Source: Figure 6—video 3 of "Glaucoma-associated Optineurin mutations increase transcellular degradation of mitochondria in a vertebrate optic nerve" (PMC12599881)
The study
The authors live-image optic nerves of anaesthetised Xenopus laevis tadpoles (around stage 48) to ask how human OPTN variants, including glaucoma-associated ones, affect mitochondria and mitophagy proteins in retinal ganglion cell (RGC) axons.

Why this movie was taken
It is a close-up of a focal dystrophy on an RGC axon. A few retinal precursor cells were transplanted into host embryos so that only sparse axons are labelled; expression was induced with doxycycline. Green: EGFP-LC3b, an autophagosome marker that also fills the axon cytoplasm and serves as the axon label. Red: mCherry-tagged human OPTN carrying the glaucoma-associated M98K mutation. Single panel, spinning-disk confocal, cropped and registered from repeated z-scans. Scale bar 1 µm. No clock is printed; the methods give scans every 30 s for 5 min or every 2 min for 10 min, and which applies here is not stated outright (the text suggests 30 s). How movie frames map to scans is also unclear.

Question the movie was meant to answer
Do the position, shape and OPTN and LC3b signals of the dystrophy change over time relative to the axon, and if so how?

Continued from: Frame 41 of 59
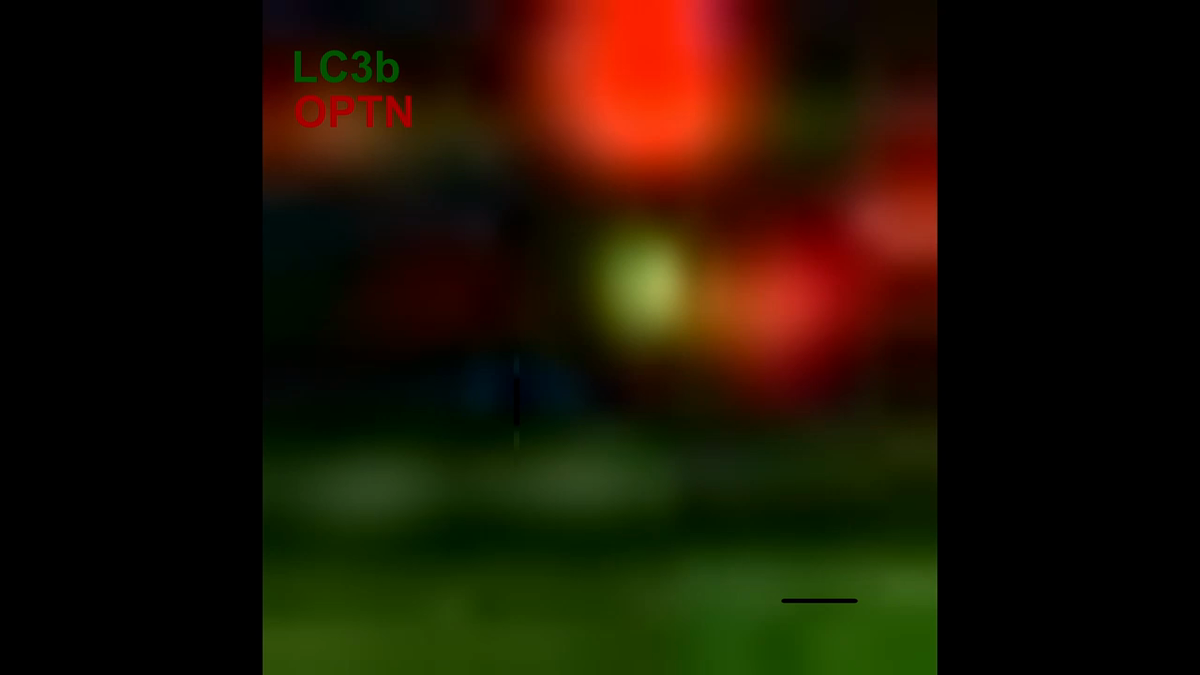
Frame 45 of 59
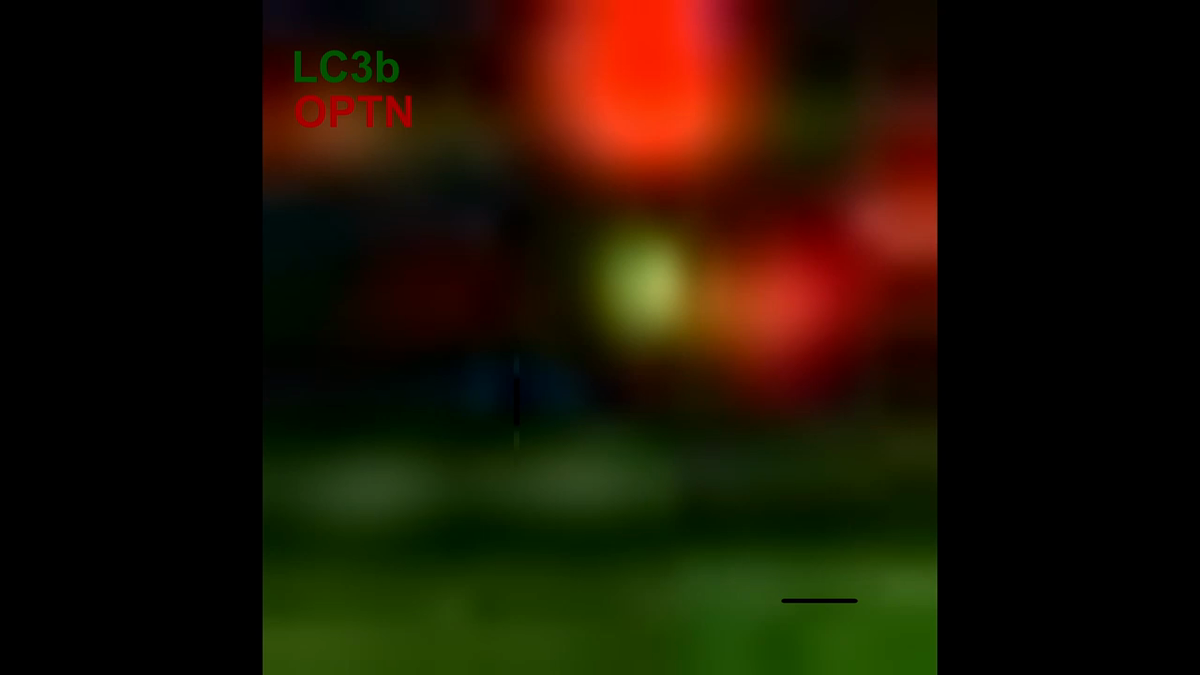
The LC3b-rich body, the adjoining OPTN mass and the axon show no visible change over this interval. The body stays clear of the faint strand, with the same zone of mixed LC3b and OPTN signal on the side facing the lower OPTN mass, and the upper mass keeps its shifted position. This again looks like one z-scan held across frames, so the body's displacement from the axon and its meeting with OPTN still rest on a single time point. The stillness cannot show that the two are bound together.

If the body stays beside the OPTN, or moves with it, in the next distinct scan, shedding from the axon would become more convincing.

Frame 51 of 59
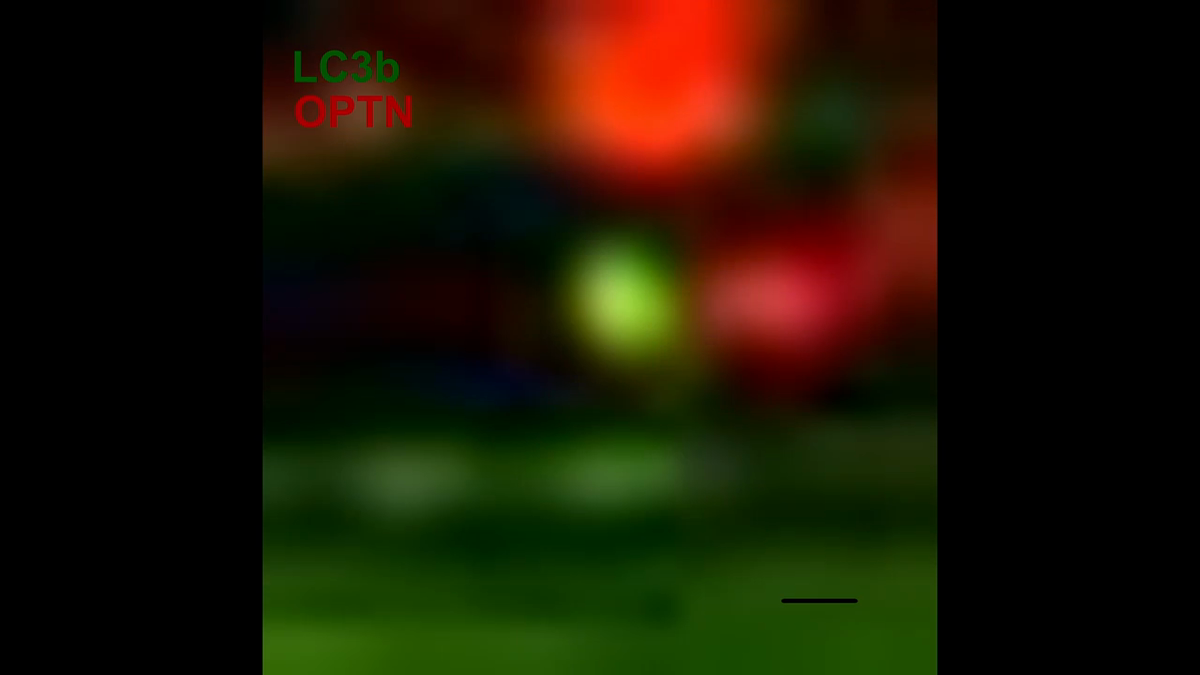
The LC3b-rich body stays displaced from the axon in a second distinct scan, so its outward shift was probably not a momentary fluctuation. It moves only about 0.4 µm, mostly along the axon and slightly back toward the faint strand, and keeps most of the extra distance it had gained. Its similar size and position make a chance swap with another structure less likely, though not impossible.

The body's overlap with the outlying OPTN shrinks. Their cores move from about 1.8 to 2.1 µm apart and the OPTN signal between them dips, though it stays well above the surroundings, so they remain close neighbours. This weakens my frame 41 suggestion that the two were parts of one shed structure. The body's own OPTN signal does not fall as the overlap shrinks, which suggests that the stronger OPTN seen there was not only spill from the neighbour. Its LC3b rises by about a third, but the strand swellings brighten by a similar fraction, so this need not mean autophagosome formation.

A dim trace of LC3b and OPTN now extends from the body toward the strand, on the side facing the OPTN mass. It hints at a thin tether, but blur from its neighbours could produce it: displacement is supported, complete shedding is not.

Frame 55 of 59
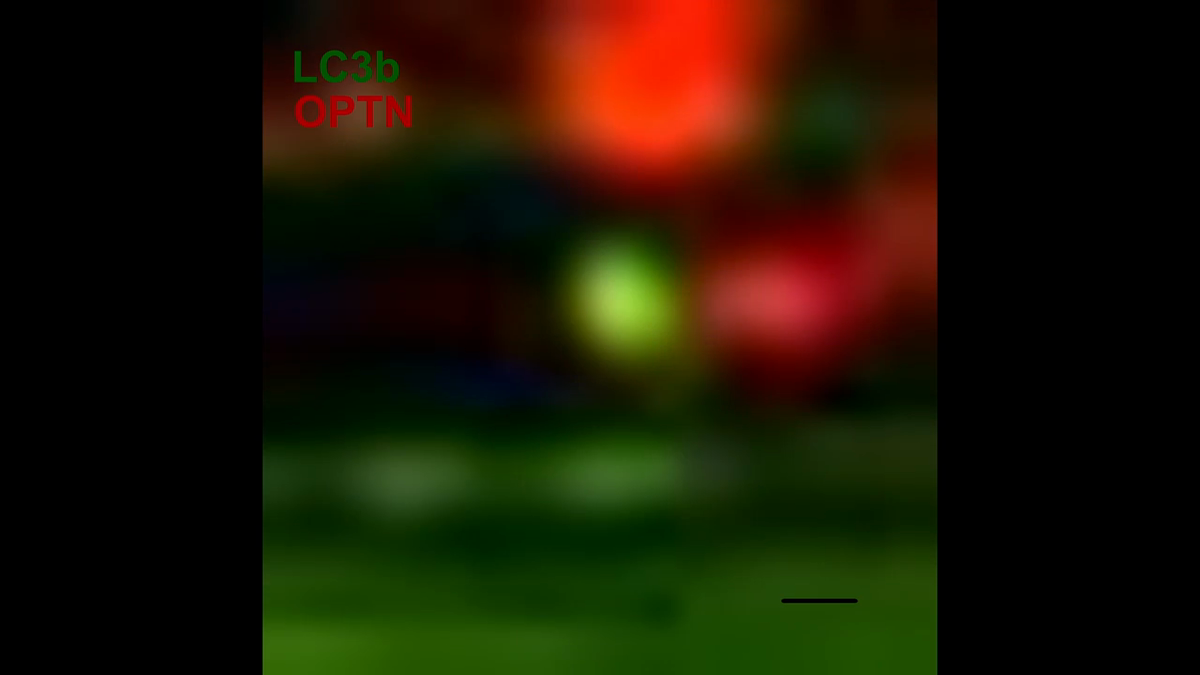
The axon, the LC3b-rich body and the OPTN material show no visible change over this interval. The body keeps its displaced position and the dim trace pointing toward the faint strand, and the dip in OPTN between it and the lower OPTN mass persists. This is most likely one z-scan held across frames, so the reduced overlap with OPTN and the trace each still rest on a single scan, while the displacement rests on two.

If the scans are 2 min apart, the body has stayed away from the axon for at least about 2 min, long enough to argue against a passing jitter but too short to show that it has left for good. A slow retraction along a tether remains possible. Which cell holds the body, if not the axon, is still unknown.

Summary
Retinal ganglion cell axons must dispose of worn mitochondria far from the soma. In other cells, OPTN links damaged mitochondria to LC3-bearing membranes (PMC6345886); in the optic nerve, some axonal mitochondria are shed and degraded by astrocytes (PMC9775504). Here an LC3b-rich body that also holds OPTN stays about 1.3–1.5 µm from a faint strand beside the axon shaft through frame 36. By frame 41 the spacing is about 2.6 µm, and it is still about 2.4 µm at frames 51–55, so the body moves outward without the axon. OPTN-rich material farther out repeatedly reshapes and creeps along the axon, the upper mass by about 2.1 µm and the lower by about 1.7 µm overall.

Seven distinct images appear: the first for one frame, the others for nine or ten. At 2-min spacing the outward step would come about 8–10 min in, but seven images match neither stated schedule exactly, so absolute times remain uncertain.

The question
Partly. The position changes: the LC3b-rich body, probably the dystrophy, is roughly stationary in frames 1–36, then lies about 1 µm farther from the axon in frames 41–55. It stays compact, with only modest shape change. Its LC3b fluctuates without a clear trend. Its OPTN peak is present from the start and about a fifth to two fifths stronger in the last two scans than before; spill from the adjacent OPTN mass may contribute, so loading is suggested, not proven. The shaft's LC3b is lower in the last four scans than in the first three, while the body and strand show no such fall, so bleaching alone does not explain it; depth could. In a companion close-up of another dystrophy, LC3b in the axon strands beside it also falls, while its OPTN and LC3b core persists and moves less than about 0.4 µm between scans. The outward movement here fits shedding, but a thin tether, later retraction or replacement by a similar object between scans cannot be excluded. Complete separation is not demonstrated.

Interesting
1. The two main OPTN masses shift about 2 µm along the axon in the same direction while the LC3b body shows little net movement that way. The net shift takes the whole series, far slower than motor-driven late endosomes in cultured axons at about 0.4 µm per second (PMC5235353). A neighbouring cell, perhaps an astrocyte, may be carrying them. Confidence in the shift is moderate, in the carrier low. Test: label astrocytes and membranes, and track in 3D.

2. The outlying OPTN material shows little LC3b. Acid could have quenched its EGFP while sparing mCherry, as in lysosomal reporters (PMC6961211), which would suggest degradative compartments; OPTN without LC3b is equally possible. Confidence is low. Test: use a pH-resistant LC3b tag and a lysosome marker, and block acidification.

3. The LC3b body moves late and mainly in one step, with LC3b toward the strand falling to the level of the surroundings afterwards. A tether may have yielded or a neighbour may have pulled. Confidence in the displacement is moderate, in the mechanism low. Test: image an axonal membrane marker faster, then photobleach the shaft and ask whether the body exchanges cytoplasm with it.

